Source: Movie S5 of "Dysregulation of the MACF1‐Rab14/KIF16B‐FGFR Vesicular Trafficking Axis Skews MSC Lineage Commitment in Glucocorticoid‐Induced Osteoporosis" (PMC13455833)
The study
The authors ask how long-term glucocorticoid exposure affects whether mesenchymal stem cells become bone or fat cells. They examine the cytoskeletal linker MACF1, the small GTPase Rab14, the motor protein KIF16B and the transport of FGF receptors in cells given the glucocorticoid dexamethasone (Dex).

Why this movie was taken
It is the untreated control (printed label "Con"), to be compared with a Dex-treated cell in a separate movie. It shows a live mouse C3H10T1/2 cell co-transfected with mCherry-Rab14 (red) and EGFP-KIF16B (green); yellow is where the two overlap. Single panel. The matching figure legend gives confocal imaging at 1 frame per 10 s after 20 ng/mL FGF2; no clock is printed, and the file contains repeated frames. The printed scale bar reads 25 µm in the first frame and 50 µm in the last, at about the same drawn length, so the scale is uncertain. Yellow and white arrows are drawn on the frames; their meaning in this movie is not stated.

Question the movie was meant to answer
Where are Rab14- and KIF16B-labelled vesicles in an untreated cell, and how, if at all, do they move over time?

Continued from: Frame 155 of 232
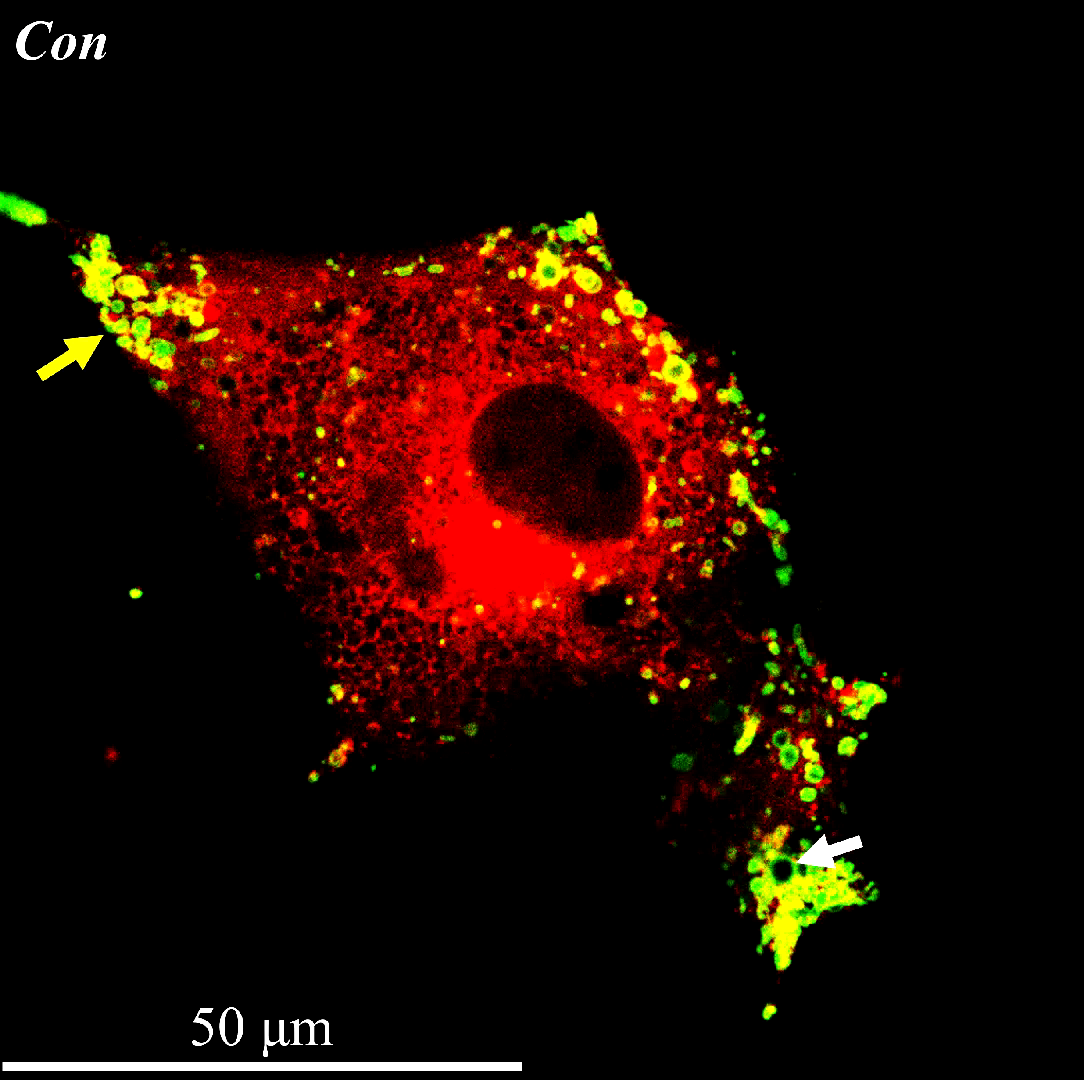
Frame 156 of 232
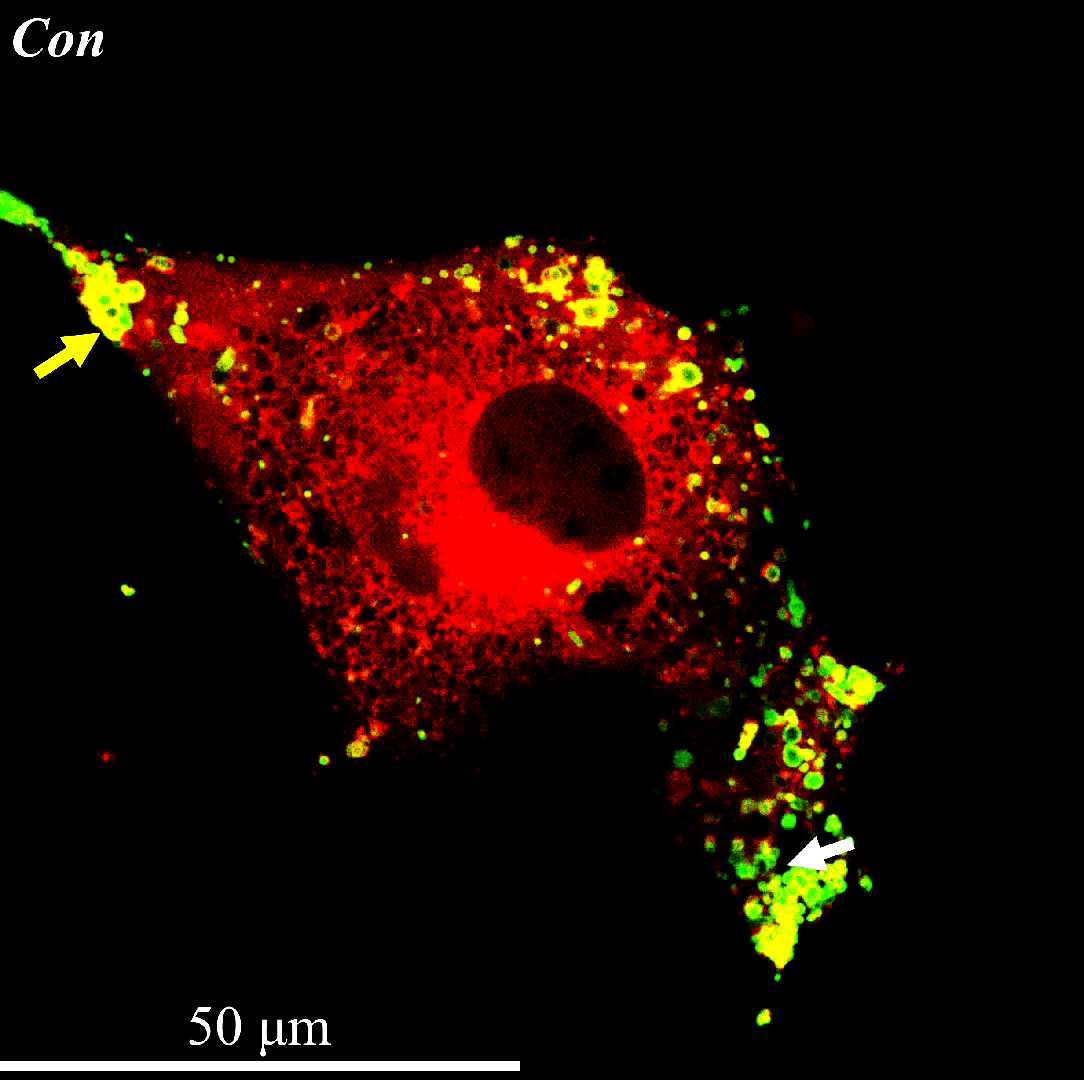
The cell is loosening some endosome groups while packing others into its tips. At the left corner, most of the spread rings give way to a compact, double-labelled cluster at the outer end, and KIF16B beads now join it to the outlying strand, strengthening the case for a continuous process rather than shed material. Plus-end stepping by KIF16B fits, but a few vesicles lie farther in, so some may have stayed behind or returned.

Beside the nucleus, the chain breaks into separate puncta around one large ring, again showing reversible clustering. Upper-corner vesicles lie farther in as that tip shortens, suggesting retraction carried them, while KIF16B puncta and faint Rab14 now occupy the margin toward the lower pole.

The arrowed lower-pole ring, my steadiest landmark, is no longer clearly recognisable among its loosened neighbours. It may have moved, collapsed or left focus, so its anchoring now looks temporary at most. The hub persists.

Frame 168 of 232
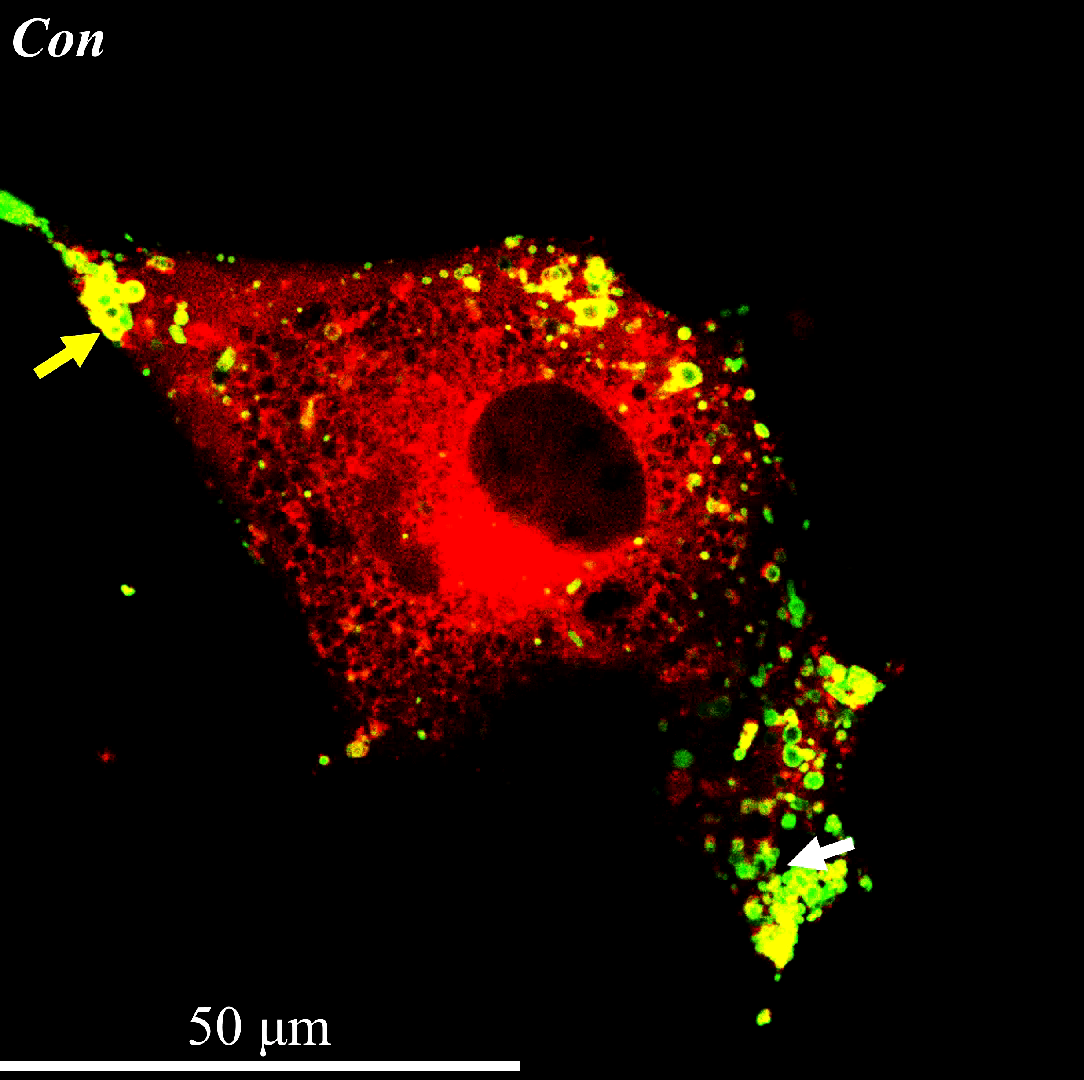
The cell shows no further endosome movement. The compact left-corner cluster, the beaded strand beyond it, the loosened puncta beside the nucleus and the small carriers around the Rab14 hub all keep their places. As in the earlier holds, one time point is probably being repeated, so this cannot show that the clustered vesicles have docked or that KIF16B has stopped. The arrowed lower-pole ring also remains unresolved among its neighbours.

The held view does show that some inner carriers are short rods rather than rings. Two lie just below the nucleus and hub, one carrying both proteins and the other mainly KIF16B, and another with both lies between the hub and the left corner. In other work KIF16B helps pull tubules from early endosomes, so these could be short tubules or fragments of them. Paired vesicles, or vesicles smeared by moving during the scan, would look similar, and no rod is seen forming or splitting here.

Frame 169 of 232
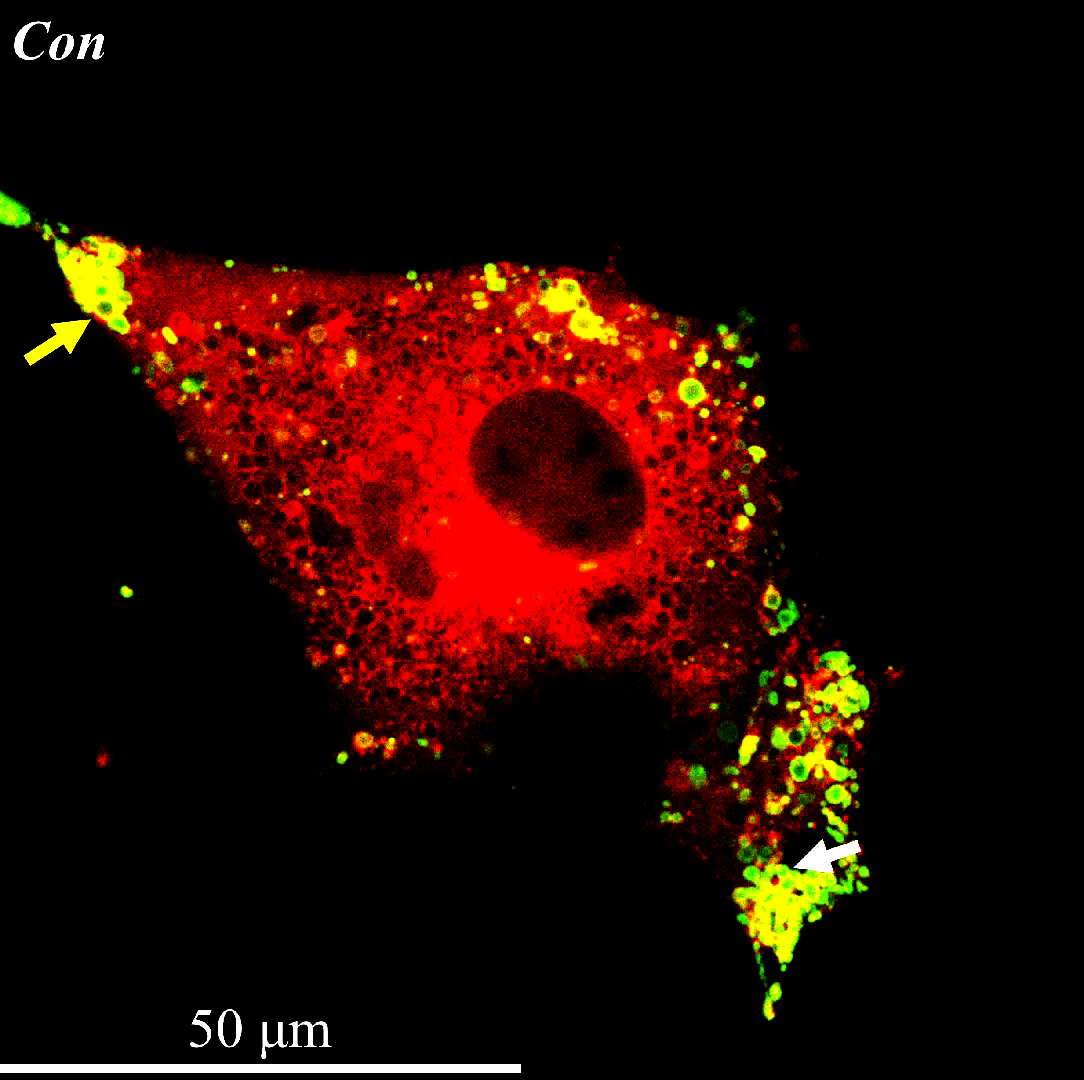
The cell is packing more endosomes into its two far tips. At the left corner, the double-labelled cluster grows denser and sits slightly farther out, while several vesicles remain behind along the flank. In the lower pole, looser rings give way to a crowded mass at the tip, with KIF16B beads now lining a thin process beyond it, probably a retraction fibre. The nucleus barely moves, so outward stepping by KIF16B fits, but narrowing of the tips could also compress vesicles already there. The arrowed lower-pole ring remains unresolved.

The edge above the nucleus moves inward with its vesicles, favouring retraction there. Nearby, the large double-labelled ring persists but loses its side clump, again showing that contacts are reversible. The rods below the hub are no longer in place, and a similar one lies against the nucleus, so these carriers are mobile or change focus; direction is unreadable. The elongated KIF16B structure along the lower margin is also replaced by a ring, so it need not have been a stable tubule.

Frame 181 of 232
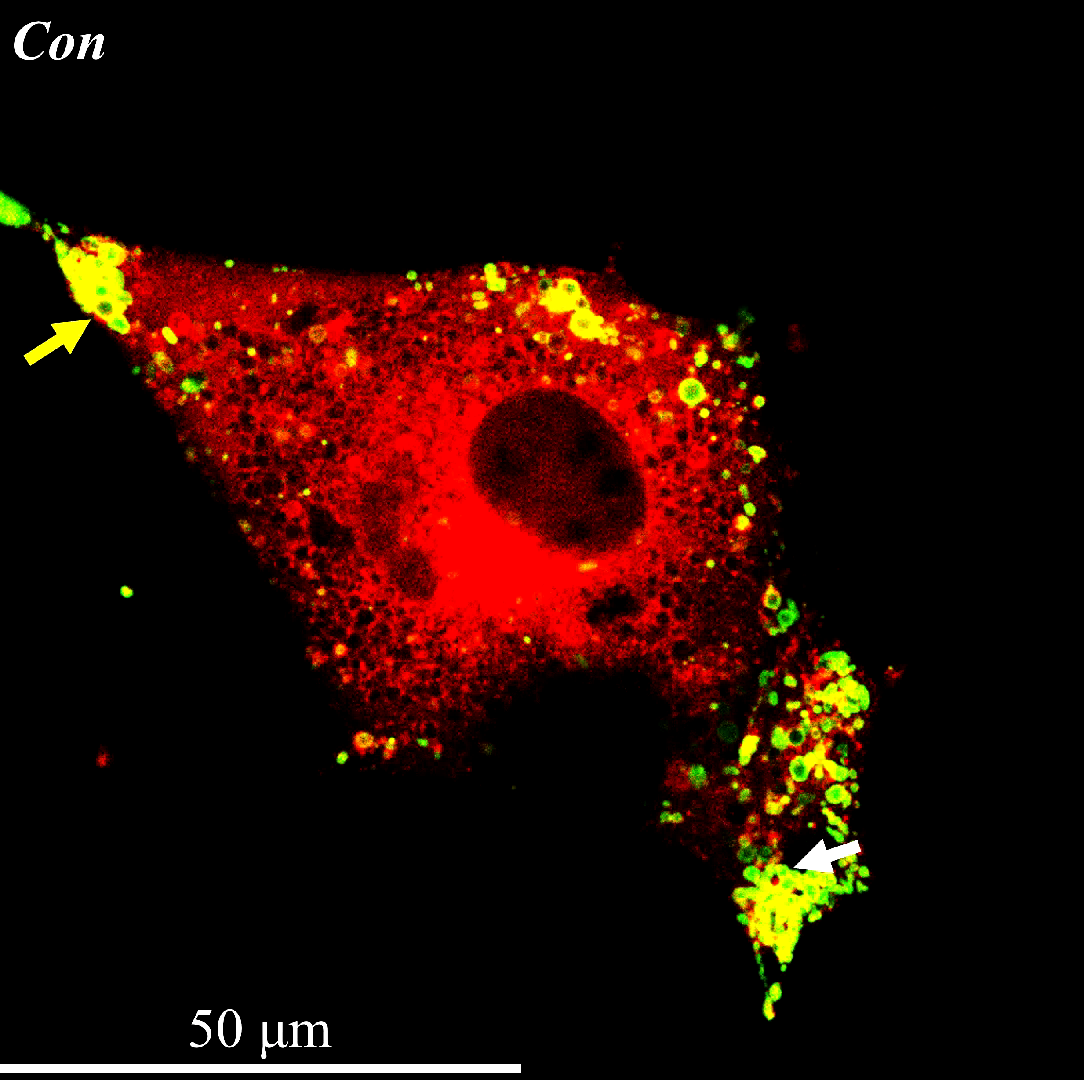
The cell shows no further endosome movement: both tip clusters, the beads on the processes beyond them, the large double-labelled ring near the nucleus and the rod against the nuclear edge all keep their places. As in the earlier holds, one time point is probably being repeated, so this cannot show that the packed vesicles have docked or that KIF16B has stalled.

The held view does weaken my suggestion that carriers shed Rab14 on their way out. The clusters packed into the left corner and the lower tip, among the cell's outermost endosomes, carry strong signal from both proteins, while many mainly-KIF16B rings lie farther back in the lower pole. Rab14 therefore probably stays on much of the cargo that reaches the tips, as expected if it keeps the motor recruited. Crowding and saturated signal could exaggerate the overlap, however, and the outlying strand beyond the left corner is still mainly KIF16B, so some membranes there may lack Rab14.

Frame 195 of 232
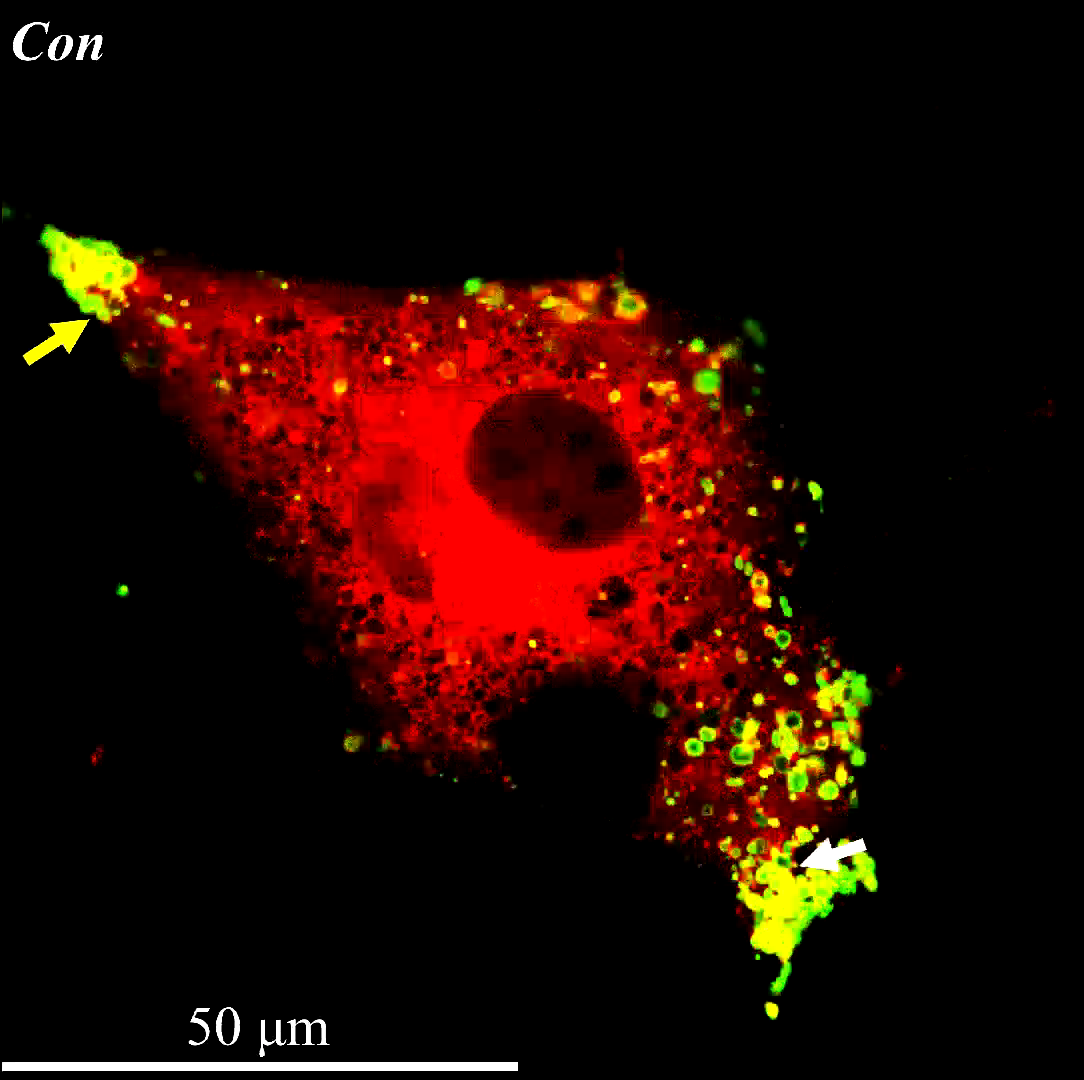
The cell keeps its tip clusters while exchanging endosomes around them. At the left corner, the cluster first opens into rings trailing along the flank, then packs together at the outer end, leaving fewer vesicles behind. Outward KIF16B stepping or tip narrowing could explain this; its outward shift only slightly exceeds that of the nucleus and detached fragment. The lower tip stays crowded while the mass behind it spreads into separate rings, arguing against wholesale fusion. The outermost bead there barely moves, so that process is probably still attached.

Beside the nucleus, the double-labelled clump along the upper edge disperses. KIF16B vesicles farther down this side now lie farther out, although the nucleus ends almost where it began, fitting plus-end transport or a spreading thin margin. The large double-labelled ring gives way to a mainly KIF16B blob, but Rab14 loss cannot be separated from replacement or defocus. Rab14 returns to the neck, again favouring focus over thinning there. The bay beside it stays empty even so, which favours a real gap in the marked cytoplasm over a simple loss of focus. The hub persists.

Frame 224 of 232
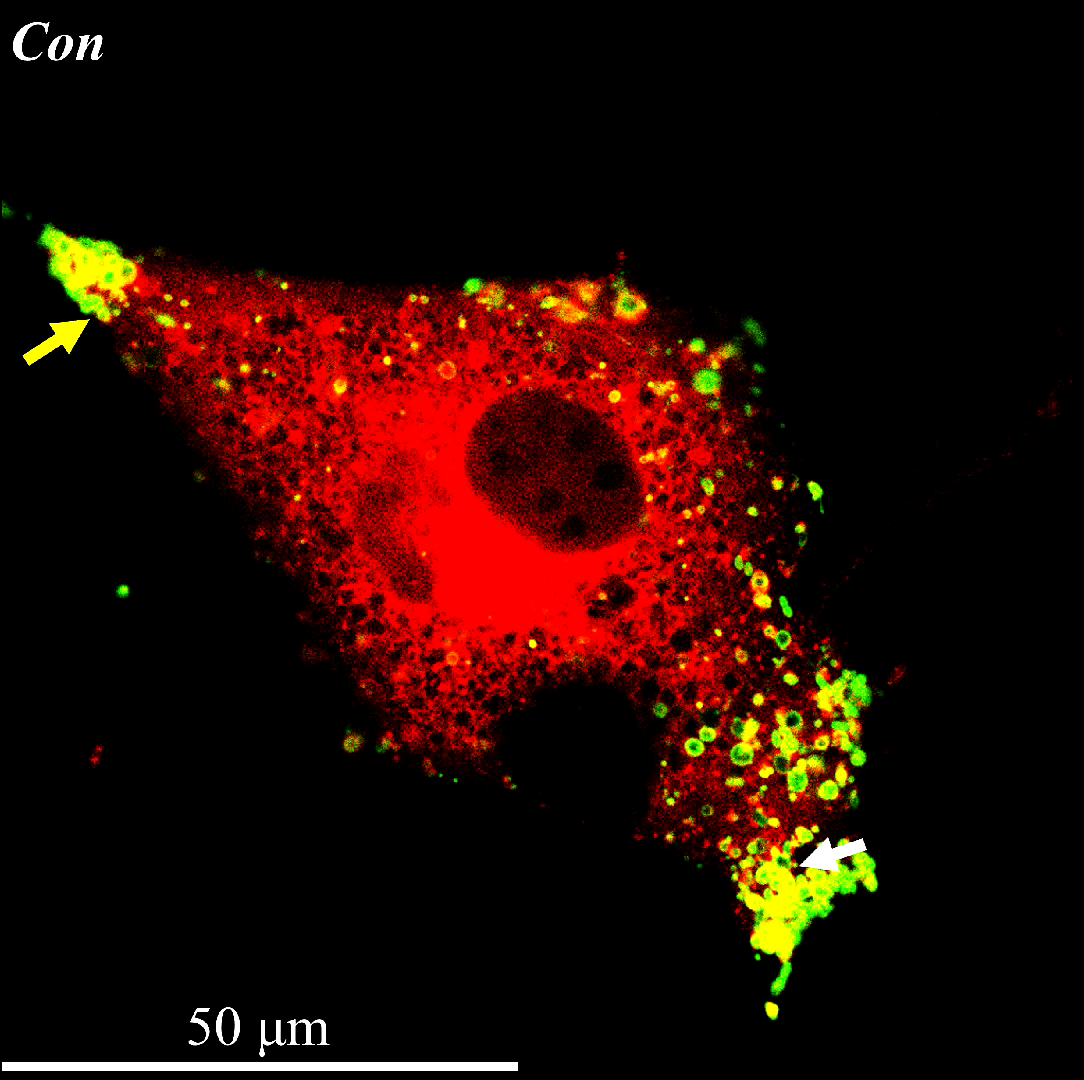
The cell shows no further endosome movement: both tip clusters, the outermost lower bead, the vesicles beside the nucleus and the puncta around the Rab14 hub all keep their places. This is probably another repeated time point, so it cannot show docking or a stalled motor.

As compression settles, a very faint, broken Rab14 thread can be followed from the margin just above the lower pole toward an outlying speck. Faint Rab14 and KIF16B specks already lay along much the same line in the first image, and parts of it have shown since, so it is probably a standing process or retraction fibre, this cell's or a neighbour's, rather than a new one. The dimmer oval regains its outline and a faint, grainy Rab14 signal, but it stays brighter than the nucleus and shows none of the dark, nucleolus-like spots seen there. A second nucleus is therefore not supported, though cytoplasm lying over a nuclear lobe could hide such spots.

Near the movie's end, this untreated cell has a persistent central Rab14 pool and KIF16B endosomes, many Rab14-positive, gathered at its tips. They repeatedly regroup, with some local outward shifts that fit plus-end transport, but no hub-to-edge run has been traced.

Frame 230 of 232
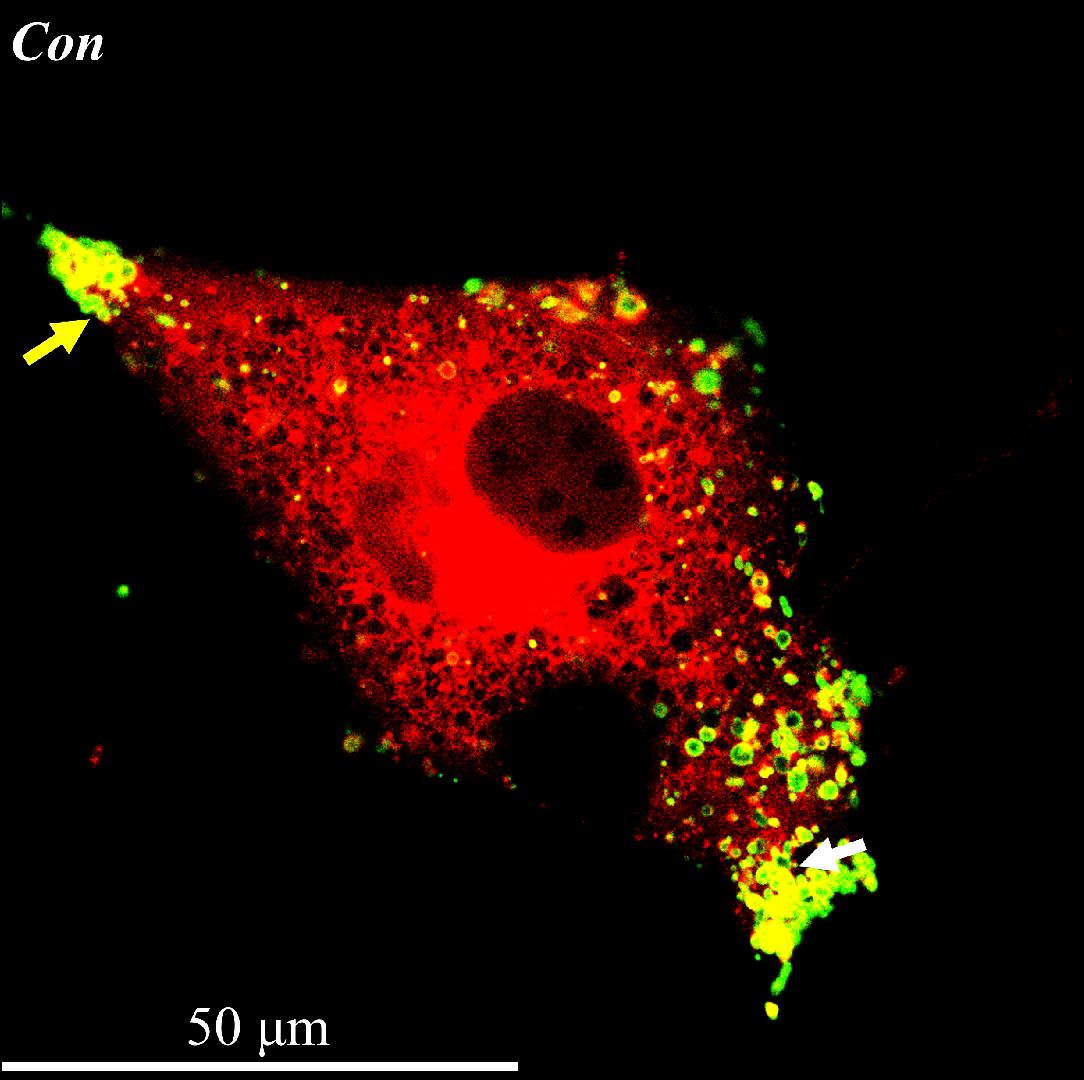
The cell shows no further endosome movement: the vesicles packed into both tips, the rings in the lower pole, the edge chain beside the nucleus and the puncta around the Rab14 hub all keep their places. Even the grain of the Rab14 pool is unchanged, so this is probably the same time point still being repeated, and it cannot show that vesicles have docked at the tips or that KIF16B has stalled.

The bay between the cell body and the lower pole is now a rounded zone lacking both markers, with a few faint Rab14 and KIF16B specks along its outer side. Those specks suggest cell margin may continue around it, so it could be a large vacuole or cytoplasm too thin or too far from focus to register. A simple concave edge that has drawn in, leaving retraction debris beyond it, would look similar. The zone has stayed empty while Rab14 in the neck beside it faded and returned, so focus alone is the weakest explanation, but without a membrane or volume marker the others cannot be told apart.

